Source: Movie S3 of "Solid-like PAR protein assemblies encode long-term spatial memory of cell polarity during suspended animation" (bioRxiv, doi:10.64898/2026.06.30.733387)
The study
The authors deprive C. elegans one-cell embryos (zygotes) of oxygen, which puts them into reversible suspended animation, and film what happens to the PAR cell polarity proteins. Embryos are mounted in an oxygen-scavenging buffer (PCA/PCD).

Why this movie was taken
It compares two anterior PAR proteins in the same embryo during the transition into anoxia. In normal oxygen, PAR-3 is found in dynamic membrane-associated clusters, while PAR-6 cycles between a PAR-3-associated clustered state and a diffuse membrane state. The embryo expresses PAR-3::GFP and PAR-6::mKate (a figure legend for a similar experiment says mCh). Imaging is TIRF at the cortical plane, so the view is of the embryo surface. Three panels: left, PAR-3 (grey); middle, PAR-6 (grey); right, merge, PAR-3 red and PAR-6 cyan, with overlap appearing whitish. The printed clock gives minutes relative to anoxia entry, from about 2 to 101 min. No scale bar is visible, and the embryo's orientation is not labelled.

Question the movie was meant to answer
How do the cortical distributions of PAR-3 and PAR-6, and their relation to each other, behave as the embryo enters anoxia?

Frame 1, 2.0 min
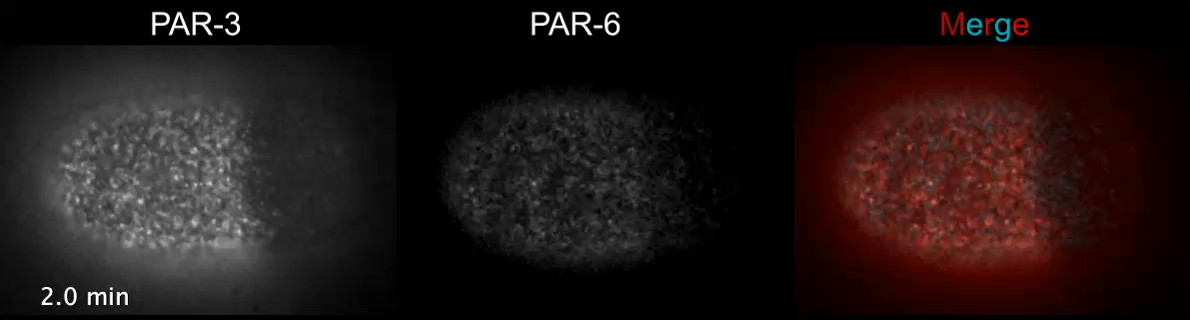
The one-cell embryo is polarised, with its anterior identifiable as the end where PAR-3 coats the cortex. PAR-3 oligomerises into membrane-bound clusters there. From other work, PAR-6 and its kinase partner PKC-3 load onto these clusters, then pass to a diffuse membrane pool bound to active CDC-42, where PKC-3 phosphorylates posterior PAR proteins and keeps them off. The posterior kinase PAR-1 in turn destabilises PAR-3 clusters, while actomyosin flow helps gather clusters anteriorly. Phosphorylation, GTPase cycling and myosin contraction all depend on nucleotide energy, so oxygen loss tests which parts of this pattern need continuous fuel and which can persist once it falls.

At 2 min the normal pattern still appears largely intact. PAR-3 forms many dense, separate clusters that stop at a sharp edge, with little signal in the posterior. PAR-6 occupies the same anterior cortex but is fainter and finer-grained, with few bright foci, as expected if much of it sits outside clusters. It also extends as weak speckle beyond the PAR-3 edge, perhaps as the CDC-42-bound pool, although autofluorescent granules could contribute. The merge shows only partial overlap, and PAR-6's dimness limits how well its cluster association can be judged. One frame cannot reveal exchange, so cycling between the two states is inferred here.

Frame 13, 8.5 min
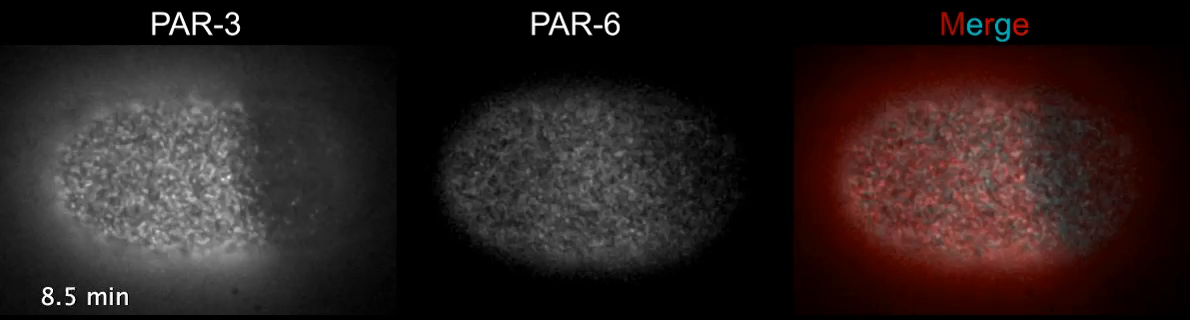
PAR-3 clusters loosen early in oxygen loss, while PAR-6 brightens without clearly changing where it sits. The brightest PAR-3 clusters fade into a closer-packed texture that changes more between frames than at 2 min, so PAR-3 is probably redistributing into smaller assemblies that move or exchange freely. Its edge stays in nearly the same place, so whatever restricts the clusters has not yet failed. Another PAR-3 embryo from this study softens at a similar time, so this may be a usual first step of anoxia entry.

PAR-6 signal rises on both sides of the PAR-3 edge in similar proportion, and the faint posterior signal climbs above the display's dark cut-off, which makes it look like spreading. Anterior PAR-3 brightens by about a fifth too, so closer coverslip contact may contribute to both. In oxygenated zygotes, PKC-3 inhibition makes PAR-6/PKC-3 less clustered, CDC-42-dependent and able to enter the posterior (PMC5563072), so early kinase loss could favour a diffuse pool. This movie does not establish one: near-surface cytoplasmic PAR-6 would look the same, and midplane views of other anoxic embryos show no posterior PAR-6 rim.

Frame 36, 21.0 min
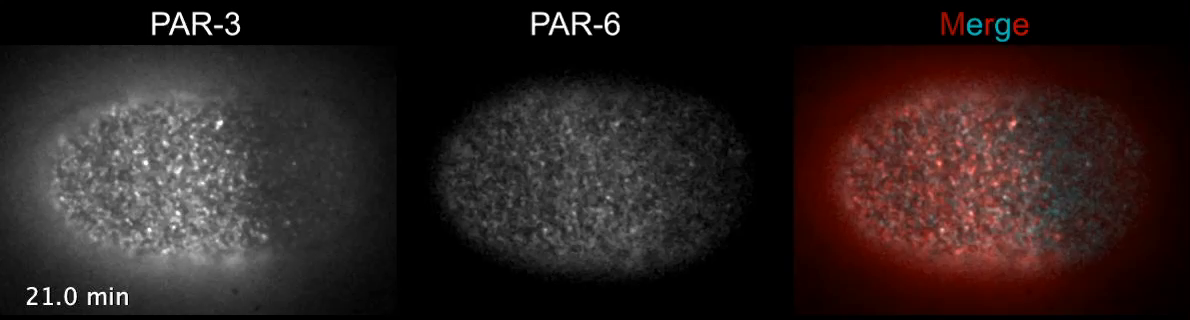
PAR-3 is now reorganising within its anterior domain. Between about 13 and 21 min its close-packed texture gradually resolves into brighter, more separate foci with darker gaps, reversing the earlier softening. The domain's edge barely moves, only a few faint puncta lie beyond it, and the domain's overall PAR-3 signal stays about level, so the coarsening does not look like renewed anterior flow or net loading. Probably PAR-3 oligomers are growing or merging locally, as PAR-3 self-association needs no ATP and the phosphorylation that normally limits clusters may be declining. Selective loss of small clusters could look similar, and individual foci cannot yet be followed for long.

PAR-6 begins to gather weakly at the same sites. It is still mostly a fine layer across both domains, but it is already enriched on average where PAR-3 is strongest, and by 18 to 21 min its strongest foci more often last from one half-minute frame to the next. Its overlap with PAR-3 therefore rises alongside coarsening rather than waiting for it to finish. PAR-6 brightness fluctuates without a sustained rise over this interval.

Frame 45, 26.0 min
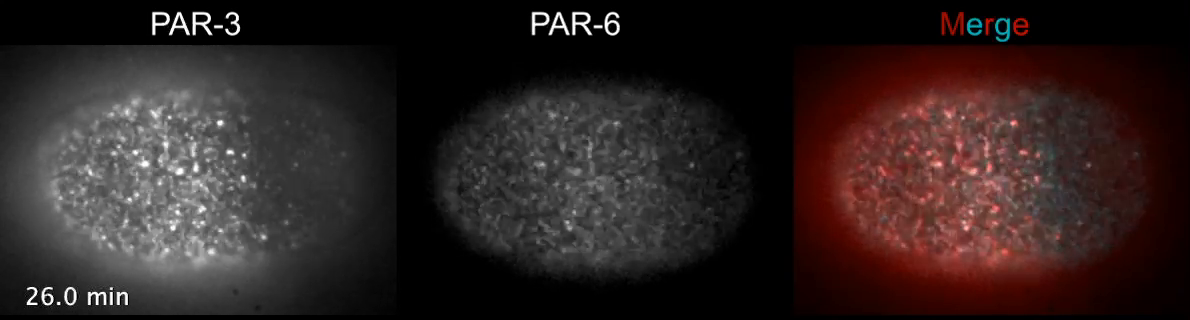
PAR-3 keeps coarsening in place. Its anterior clusters grow brighter and stand further apart over these five minutes, while the domain edge stays put. Cluster growth is therefore continuing without visible large-scale cortical flow, consistent with local oligomerisation or merging as turnover slows.

A few small PAR-3 puncta are also slightly clearer in the posterior. PAR-1 phosphorylation normally limits PAR-3 there, so falling kinase activity could be letting small oligomers survive. They remain sparse and faint, so posterior exclusion still largely holds.

PAR-6 is now gathering at lasting sites within the PAR-3 domain. About eight of its twelve strongest foci at 24.3 min are still there at 26.0 min, where chance would give about one, and the largest PAR-3 clusters are generally enriched for PAR-6. Recruitment is thus under way, though noise and compression in this dim channel still hide many foci from frame to frame. Bleed-through from GFP, which can turn partly red without oxygen, could add to it. Much PAR-6 signal remains spread across both domains, as a membrane pool independent of PAR-3 clusters, as near-surface cytoplasm, or both.

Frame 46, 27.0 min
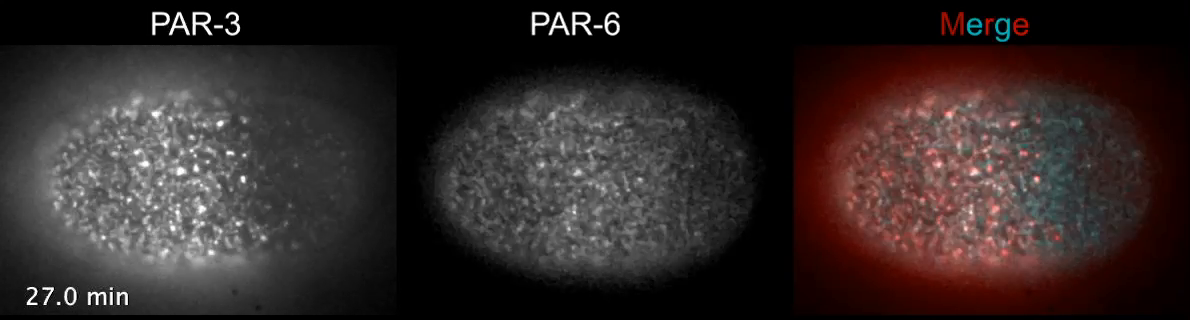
PAR-3 has changed little in this minute. Its brightest anterior clusters and its domain edge can be matched between the two frames, so much of the cluster pattern now persists for at least a minute, consistent with slow movement and turnover. The posterior puncta are no clearer and some look fainter, so they do not yet show PAR-3 escaping posterior exclusion.

PAR-6 holds its sites too. Eleven of its twelve strongest foci at 26.0 min are still there at 27.0 min, including those on large PAR-3 clusters, so PAR-6 is settling onto PAR-3 as the clusters themselves stabilise.

PAR-6 also looks brighter across the whole surface, but a one-minute rise in a channel that has fluctuated before is not good evidence of new membrane loading. The signal without PAR-3 is most evident just beyond the PAR-3 edge and weakens toward the posterior pole. A mobile membrane pool leaking from the anterior could produce that gradient, but so could near-surface cytoplasm: in midplane views of another anoxic embryo, cytoplasmic PAR-6 falls from anterior to posterior while the posterior membrane shows no rim.

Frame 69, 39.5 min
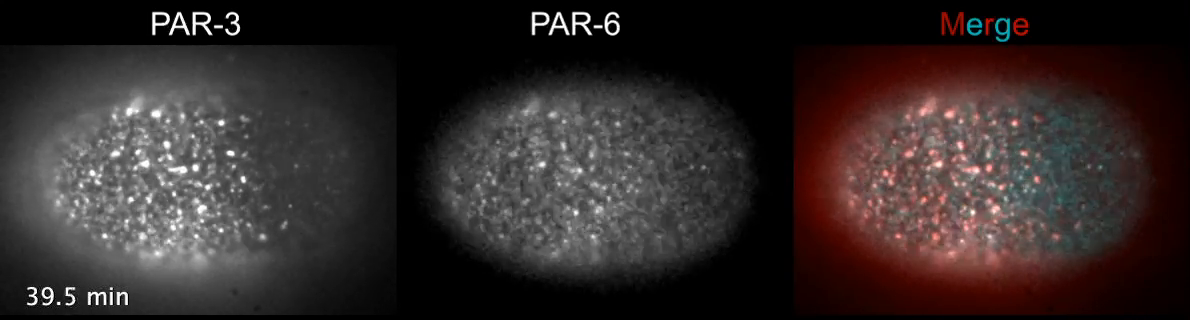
PAR-6 keeps accumulating on PAR-3 clusters as they grow. The contrast of PAR-6 at the strongest PAR-3 sites rises by roughly 40% over these twelve minutes, a little faster than the contrast of PAR-3 itself. Most of its foci hold their positions: ten of the twelve strongest at 35 min are still there at 39.5 min.

Retention on PAR-3 would fit falling ATP. In vitro, the aPKC kinase domain forms a stalled complex with its target site on PAR-3 when ATP is missing (PMC9793311), and PAR-3 and active CDC-42 compete for PAR-6/aPKC, so losing CDC-42-GTP would push the same way. Drug inhibition of PKC-3 in oxygenated zygotes instead reduces PAR-6 clustering (PMC5563072), so simple kinase inhibition is not an adequate explanation. Bleed-through from anoxia-shifted GFP could mimic some foci, although PAR-6::GFP imaged in other embryos of this study also forms anoxic clusters that need PAR-3.

PAR-3 meanwhile coarsens further, its clusters brighter and separated by darker gaps. Several large clusters and the domain edge barely move, so growth probably comes from local exchange or short-range merging rather than flow. PAR-6 signal without matching PAR-3 still covers the posterior, from a membrane pool, near-surface cytoplasm or both.

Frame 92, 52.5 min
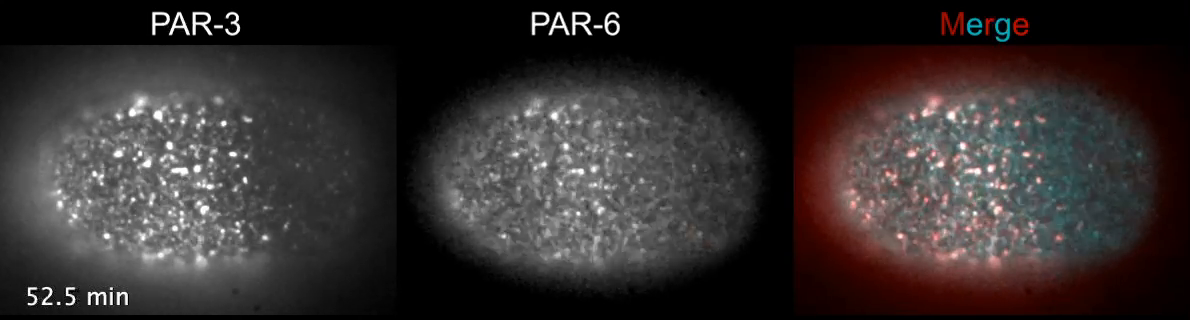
PAR-6 is consolidating on PAR-3 clusters that have become nearly immobile. Most of the brightest PAR-6 foci hold their positions for the full 13 minutes, coincide with large PAR-3 clusters and stand out even when the whole PAR-6 channel dims. More anterior foci reach this strength by 52.5 min. This strengthens the case for retention on PAR-3, perhaps because PKC-3 stalls on PAR-3 when ATP runs short or because less active CDC-42 competes for it. The enrichment is uneven, however, and bleed-through from the brightest clusters remains possible.

PAR-3 coarsening has slowed: the same large clusters remain, and a closely spaced, elongated group stays in place without rounding into one spot. Low mobility may now limit further merging. The domain edge also holds, so this boundary persists without visible flow.

In the posterior, PAR-6 stays mostly diffuse. Faint PAR-3 puncta there have become somewhat more numerous but remain sparse, so posterior exclusion is at most slightly relaxed. The apparent rises and falls of PAR-6 there track whole-channel brightness, so they do not show a membrane pool filling or emptying.

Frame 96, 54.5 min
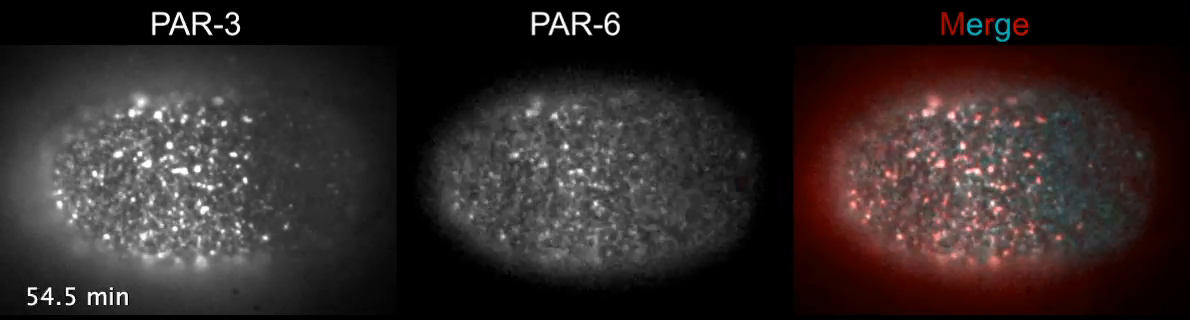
PAR-3 and PAR-6 are holding a nearly static arrangement, with no new redistribution over these two minutes. The large PAR-3 clusters and the domain edge stay in place, and the elongated central group still does not round up, as expected if cluster exchange and movement are now very slow.

The strongest PAR-6 foci also persist at half-minute sampling. A pair matches the elongated PAR-3 group throughout, so PAR-6 probably stays associated with these clusters, although this shows persistence of the site rather than of individual molecules. Merged clusters vary from pale to PAR-3-dominated, which uniform bleed-through alone would not readily explain. The finer PAR-6 texture between foci keeps changing, perhaps from a mobile pool, but noise and compression could produce the same effect.

PAR-6 dims over the whole surface at 54.5 min, foci included. Because this resembles earlier channel-wide fluctuations, the weaker posterior signal and the redder merge do not show PAR-6 leaving the membrane or moving onto PAR-3.

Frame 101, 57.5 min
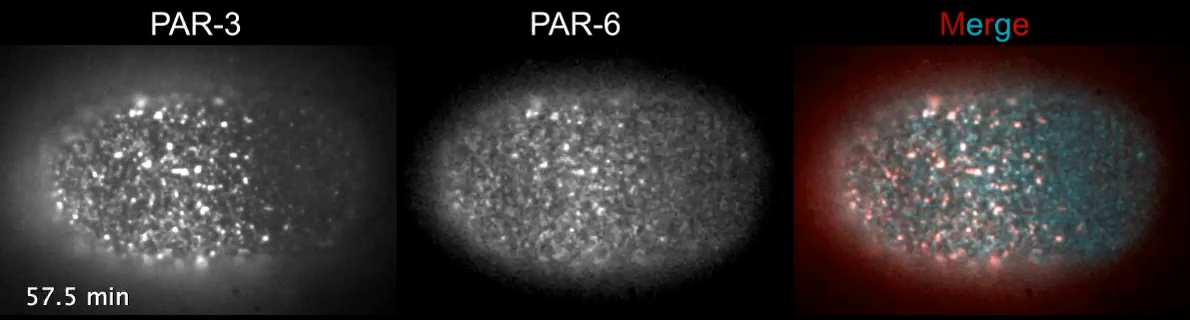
PAR-3 and PAR-6 remain in the same nearly arrested arrangement. The large PAR-3 clusters and the domain edge keep their places. The elongated PAR-3 group and its matching PAR-6 foci also persist, even as PAR-6 brightness rises and falls between neighbouring frames. PAR-6 therefore still marks these PAR-3 sites, probably because its release is slow, though new molecules could be replacing old ones there.

PAR-6 regains its surface-wide signal by 55.5 min, too quickly and evenly to suggest a new round of membrane loading. This supports reading the dimming at 54.5 min as a channel fluctuation rather than loss from the cortex.

Diffuse PAR-6 signal continues across the PAR-3 edge with only a modest drop, so the sharp posterior region in the merge mainly reflects missing PAR-3. That signal need not be on the membrane. Midplane views of other anoxic embryos show PAR-6 on the anterior membrane, graded in the cytoplasm, and without a posterior rim, so near-surface cytoplasm probably supplies much of it. A small CDC-42-bound membrane pool or autofluorescence could add to it, and neither is resolved here.

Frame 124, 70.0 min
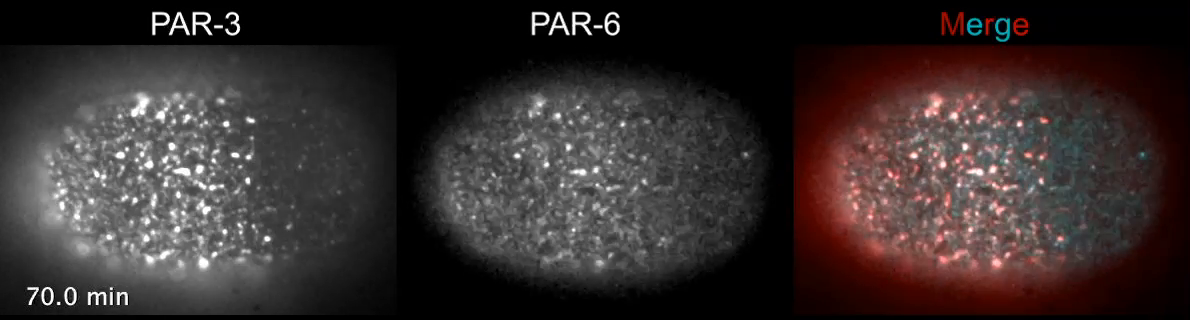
PAR-3 and PAR-6 remain close to arrest, now for more than twelve further minutes. The same large PAR-3 clusters and the domain edge stay in place, and the elongated central group and its neighbouring focus neither round up nor visibly fuse. With so little movement, PAR-3 clusters probably have few chances to meet, so the coarsened pattern can outlast the energy-dependent processes that built it.

One local change does occur. A gap empty of both proteins opens beside the elongated group at about 63 to 66 min and widens to roughly 3% of the embryo's length by 70 min. Because PAR-3 and PAR-6 are lost together, local lifting of the cortex from the coverslip or something pressing beneath it is more likely than selective release of PAR-6.

PAR-6 keeps marking many of the same PAR-3 sites, including a short row of foci beside the elongated group that lies on existing PAR-3. PAR-6 between foci and in the posterior rises at 64 min and falls by 65.5 min, so its low level at 70 min does not establish loss of the diffuse signal.

One strong PAR-6-channel spot near the posterior pole persists, over only a faint PAR-3 punctum. Bleed-through cannot easily explain that imbalance, but an autofluorescent granule could.

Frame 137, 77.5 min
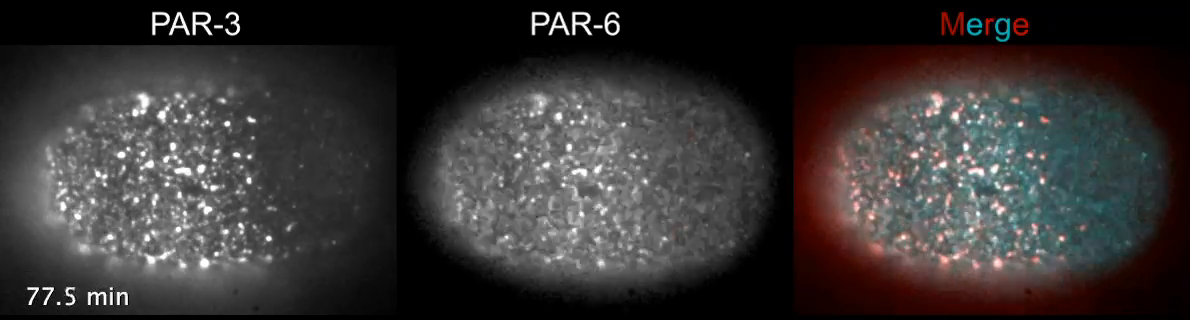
PAR-3 and PAR-6 keep their near-static arrangement, apart from the gap beside the elongated group, which keeps widening. It covers roughly one and a half to two times the area it had at 70 min and is empty of both proteins, so local membrane lifting or an object beneath the cortex is more likely than selective PAR-6 release, though clearance of both is possible. The main PAR-6 foci, including those on the elongated PAR-3 group, persist through the interval without fusing.

Small PAR-6 foci nearby look sharper from about 72.5 min. The PAR-3 clusters just across the gap already carried PAR-6, so this is more likely better visibility than new loading. The short row beside the gap also remains in PAR-3, with its weaker far end fading in PAR-6.

The domain edge largely holds for PAR-3, though puncta just beyond its lateral flank are clearer by 75 min. Posterior exclusion may be relaxing slightly there, or small clusters may have come into the TIRF field.

Diffuse PAR-6 signal again covers the posterior at 77.5 min, so its dimness at 70 min was not lasting loss. Because the rise spans the whole surface and follows flicker, it does not show new membrane loading.

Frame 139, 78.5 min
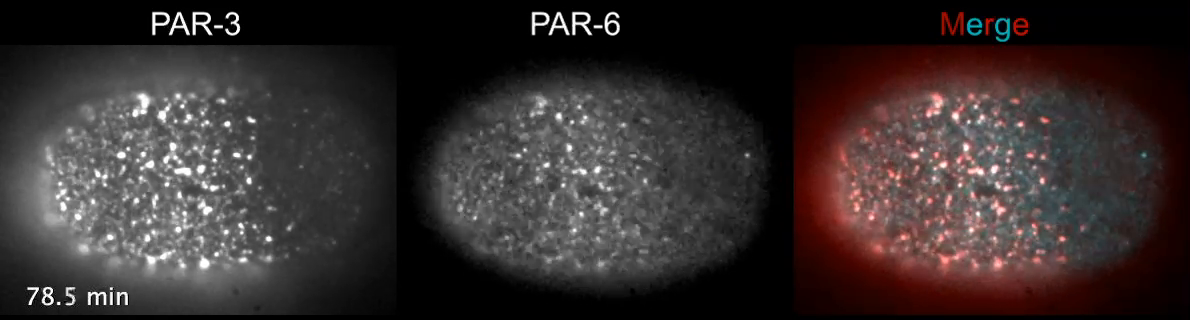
PAR-3 and PAR-6 stay arrested over this minute, with no new redistribution. The large PAR-3 clusters, the elongated central group and the domain edge keep their places, and PAR-6 still marks the elongated group and its neighbours, as well as the small foci around them.

PAR-6 dims between foci and across the posterior, so the merge looks redder. A fall this quick and widespread resembles the earlier channel-wide swings, and does not show a diffuse pool leaving the membrane or transferring to PAR-3 clusters.

The gap beside the elongated group is dark for PAR-6 and also empty of PAR-3, to about the same extent. Loss of both proteins at one site favours local membrane lifting or an underlying obstruction over selective PAR-6 release, though clearance of both remains possible. The PAR-6-channel spot near the posterior pole persists, with only a faint PAR-3 punctum beneath it.

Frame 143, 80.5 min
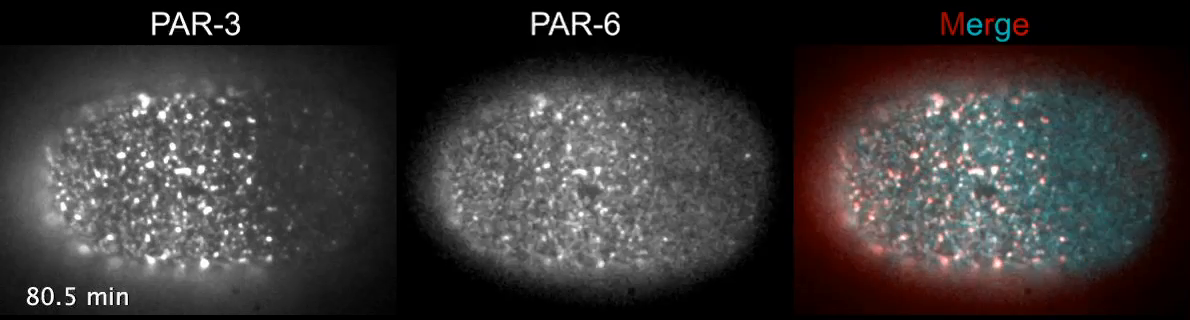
PAR-3 and PAR-6 remain arrested on the cortex. Over these two minutes the large PAR-3 clusters, the elongated central group and the domain edge stay in place, and PAR-6 keeps marking the same sites. On the elongated group, the two PAR-6 foci read as one continuous bar at 80.0 and 80.5 min while the underlying PAR-3 keeps its shape. PAR-6 may therefore be filling in along an existing PAR-3 scaffold, rather than clusters fusing, but two frames of a compressed, flickering channel cannot establish this.

Diffuse PAR-6 signal brightens over the whole surface in the last half minute, posterior included. This again shows that the dimness at 78.5 min was not lasting loss, and the rise is no better evidence of loading. The dark gap persists through these swings and is equally empty of PAR-3, so it is a real local feature.

PAR-3 puncta beyond the edge become no clearer, giving no further sign of weakening posterior exclusion. The spot near the posterior pole varies in strength but stands out in every frame.

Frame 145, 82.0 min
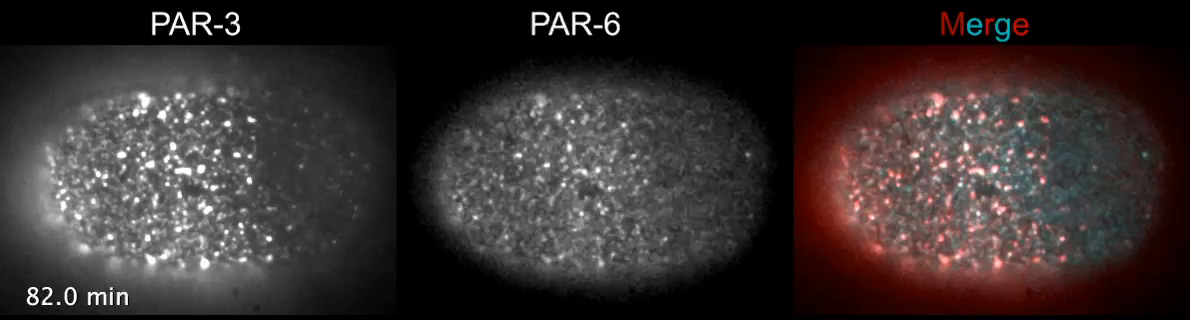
PAR-3 and PAR-6 show no new redistribution over this minute and a half. The large PAR-3 clusters, the elongated central group and the domain edge all hold position, so the PAR-3 scaffold still appears too slow to merge or spread visibly.

PAR-6 still marks the same main PAR-3 sites, but it dims by 82.0 min across the foci, the finer layer between them and the posterior alike. Release from PAR-3 would darken the foci selectively, and transfer onto PAR-3 would brighten them. Neither happens, so the redder merge does not report a change in partitioning. PAR-3 keeps its brightness meanwhile, which argues against the cortex lifting away and favours another fluctuation in the PAR-6 channel.

The PAR-6 bar on the elongated group is continuous at 81.0 min but thinner and uneven at 82.0 min, so my suggestion that PAR-6 was filling in along this scaffold is not supported. The neighbouring dark gap persists through the dimming.

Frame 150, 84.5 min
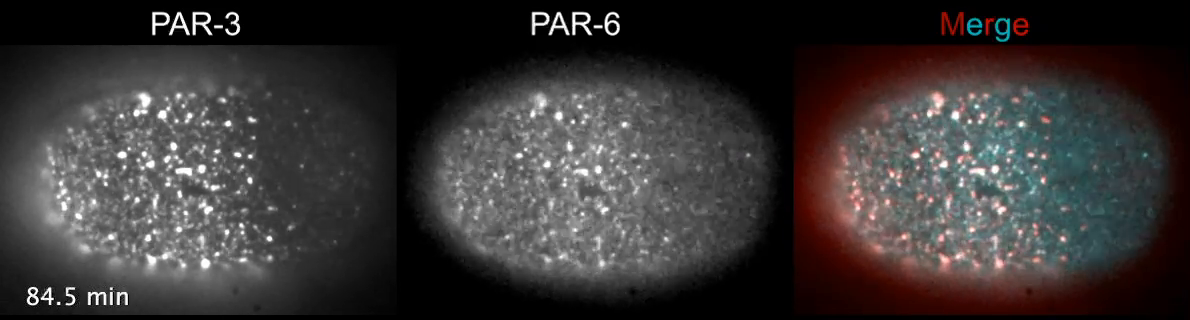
PAR-3 and PAR-6 remain arrested, with no lasting redistribution over these two and a half minutes. The large PAR-3 clusters, the elongated central group and the domain edge keep their positions, so the PAR-3 scaffold still shows no sign of flow, fusion or dispersal.

PAR-6 stays on the same main PAR-3 sites. Its bar along the elongated group breaks into uneven pieces around 83.0 min, then reads as continuous from 83.5 to 84.5 min over PAR-3 of unchanged shape. Because the bar has now come and gone more than once, PAR-6 probably occupies much of this scaffold throughout, with weak signal fragmenting it, rather than repeatedly leaving and reloading.

Diffuse PAR-6 brightens across both domains by 84.5 min, which again shows that the 82.0 min dimming was not lasting loss. The paler anterior merge follows this surface-wide rise, so it does not establish further PAR-6 transfer onto PAR-3. The gap beside the elongated group stays dark for both proteins.

